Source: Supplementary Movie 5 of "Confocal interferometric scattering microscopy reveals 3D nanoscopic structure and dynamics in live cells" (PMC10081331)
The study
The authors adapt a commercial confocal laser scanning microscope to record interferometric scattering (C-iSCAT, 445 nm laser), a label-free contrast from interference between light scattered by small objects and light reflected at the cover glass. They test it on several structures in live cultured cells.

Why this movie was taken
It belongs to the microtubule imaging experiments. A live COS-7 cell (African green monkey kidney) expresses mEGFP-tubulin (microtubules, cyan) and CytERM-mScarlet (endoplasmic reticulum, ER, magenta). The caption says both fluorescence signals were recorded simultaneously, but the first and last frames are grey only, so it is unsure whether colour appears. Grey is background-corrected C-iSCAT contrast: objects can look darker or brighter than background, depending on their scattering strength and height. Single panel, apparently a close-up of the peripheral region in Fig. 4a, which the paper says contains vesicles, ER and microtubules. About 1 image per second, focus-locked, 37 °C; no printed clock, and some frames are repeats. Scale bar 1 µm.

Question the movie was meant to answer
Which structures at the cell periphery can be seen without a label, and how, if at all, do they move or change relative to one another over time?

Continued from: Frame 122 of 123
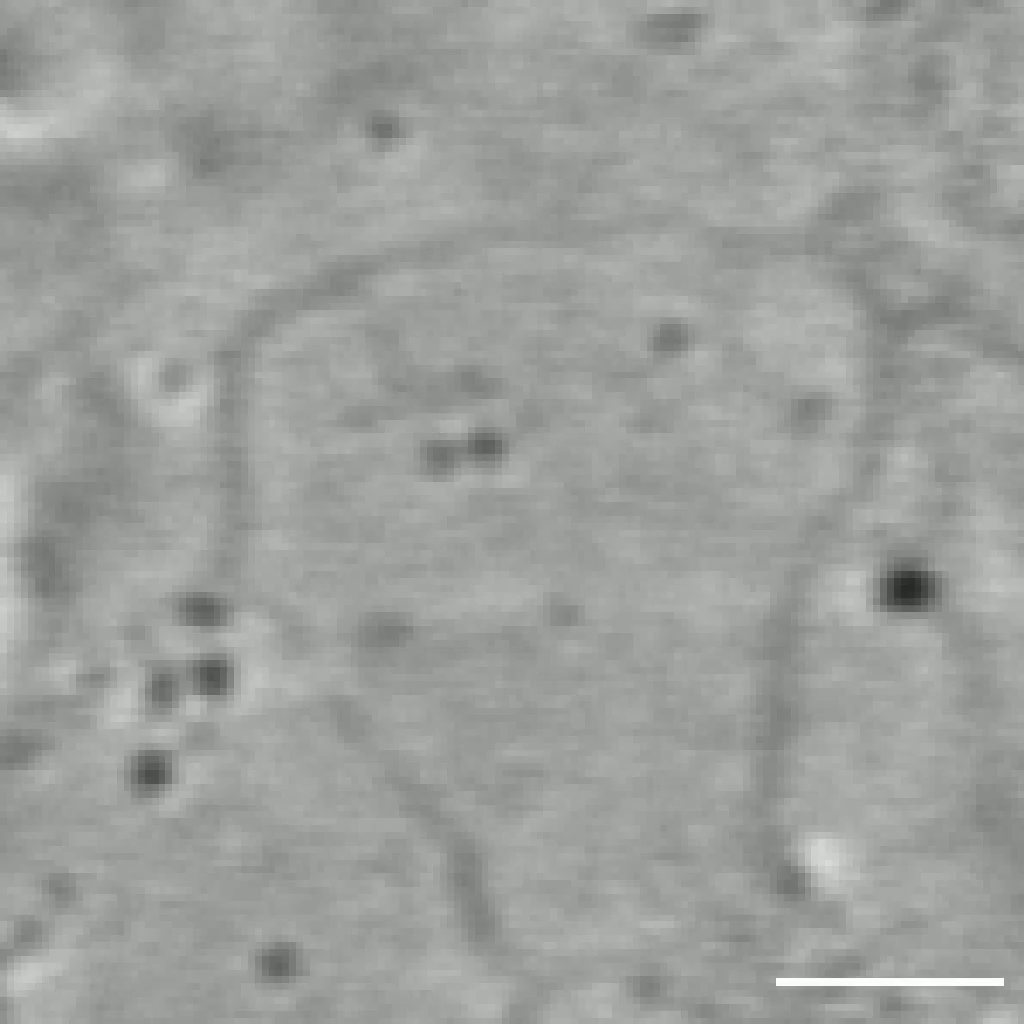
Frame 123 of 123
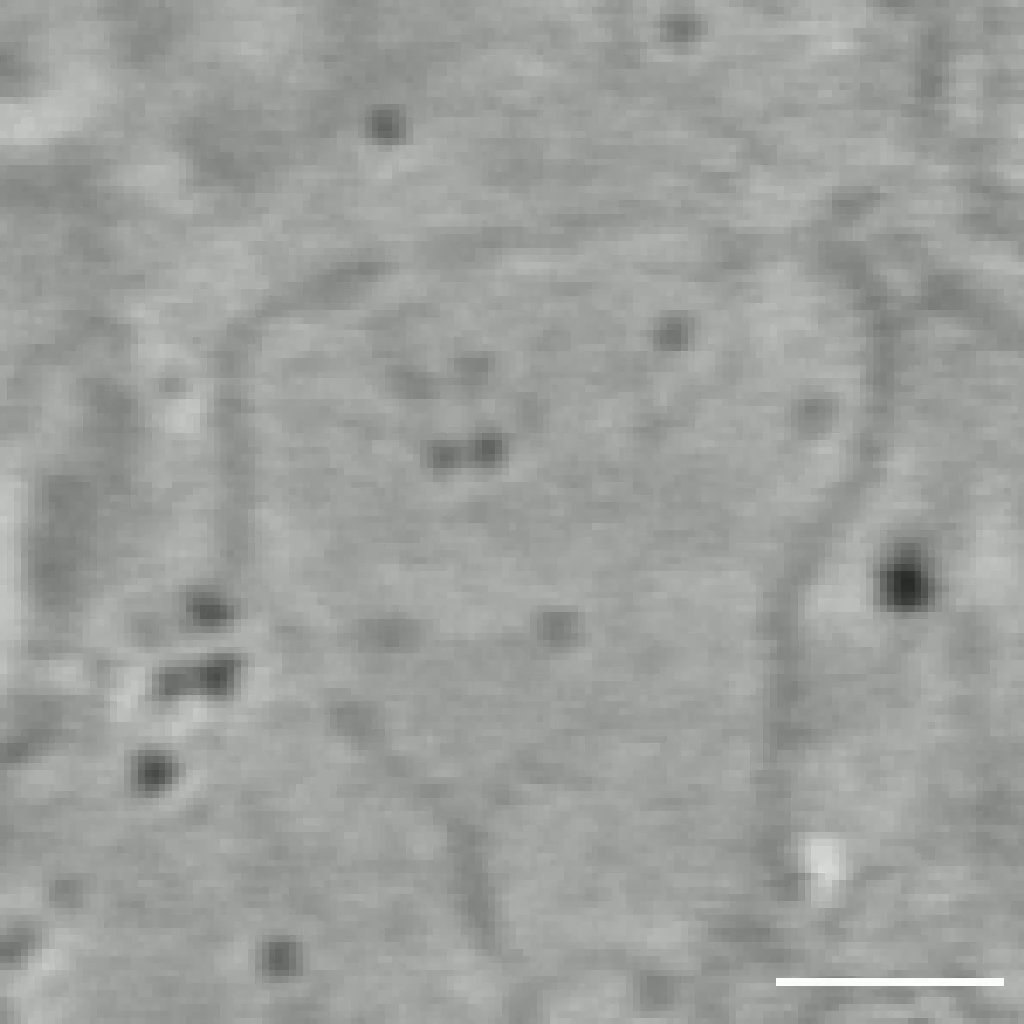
The large vesicle stays parked beside the long ER tubule, where it has rested within roughly 0.2 µm for about nine seconds since its burst; that is too short to tell a motor stall from tethering. The tubule beside it keeps its gentle bend, so no strong pull on the membrane is visible now.

In the left cluster, two neighbouring vesicles draw only about 0.03 µm closer and blur into one dumbbell, returning to the spacing they had one image before. This is jostling or localisation noise rather than a lasting approach; their two centres can still be made out and nothing shows fusion. A faint vesicle inside the polygon darkens almost in place, more likely by changing height than by travelling, although flicker is possible. The central pair stays together.

The ER polygon keeps its layout, but its upper side looks broken again near the left shoulder, so the continuous arch I described depends partly on momentary contrast and does not prove lasting membrane continuity.

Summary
At this COS-7 cell edge, ER tubules form polygons joined by three-way junctions, among vesicles and microtubules that partly follow other routes. Frames 1–66 hold one moment while CytERM (frames 5, 13, 21), mEGFP-tubulin (29, 37) and both together (51–54) are displayed in turn, so they give layout, not stability. Frames 67–123 are the time lapse, about 57 seconds, without labels.

By frame 74 a vesicle had left the lower ER junction in bursts of up to about 0.75 µm per image, beside the microtubule crossing the polygon, and the upper strand's junction lay about 0.5 µm down the long tubule. By frame 90 the lower junction had slid about 0.5 µm, and by 106 it had partly reversed. After frame 90 the darkest vesicle moved about 1 µm along to the edge of the view, and a small ER loop formed and tightened where it had been. A wider view of the same recording shows it waiting there until frame 110. At 111 it, or a very similar vesicle, jumped back about 1.8 µm, moved another 1 µm in three images and parked beside a briefly kinked tubule until 123. Pauses and bursts fit motor transport, but motors were not labelled. The polygon survived throughout in altered shape.

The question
The movie answers largely. Without a label, vesicles are clearest and ER tubules are visible but incomplete; comparing frames 1 and 5 shows ER that scattering misses. Microtubules are weak and uneven: the one crossing the polygon and the faint upright line leave dark traces about 40% as strong as the long ER tubule, while the brightest tubulin band has no matching dark strand (frames 29, 33). Over frames 67–123, ER tubules bend and junctions slide while the polygon persists; some vesicles jump, two of them near tubulin lines seen at the start, and others remain local. ER bends as the large vesicle passes (frames 111–114), suggesting coupling without proving it. Because labels appear only over the still moment, microtubule movement, transport along them during the time lapse and the identity of newly visible strands remain unsettled.

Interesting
1. The ER loop that formed behind the departing vesicle and tightened (frames 90–106) suggests loop closure, in which tension slides junctions together and removes a tubule, as described in COS-7 and other mammalian cells (PMC11494354). I am moderately sure of the shape change, less sure that the loop closed rather than opened into its neighbour. Fast CytERM imaging alongside C-iSCAT, with atlastin or lunapark depleted, would test it.

2. The tubule drawn out and then kinked behind the passing vesicle (frames 111–114) could mean a moving vesicle tows ER through a contact. Confidence is moderate, because the tubule bows to the vesicle, a second strand trails to it, and both recoil, but independent ER sliding could look similar. Rab7 or LAMP1 with ER and tubulin labels would identify the vesicle and its track; depolymerising microtubules or disrupting VAP-dependent contacts should weaken the coupling if this is right.

3. Small vesicles remain near the polygon's centre (frames 1, 74, 123), away from distinct ER or tubulin lines at the start. They may be caged by actin or attached to the plasma membrane. I am fairly sure of the local grouping, but not that the same vesicles persist, and at least one appears to leave early. Continuous 3D tracking with actin and endocytic markers, before and after latrunculin, would test this.

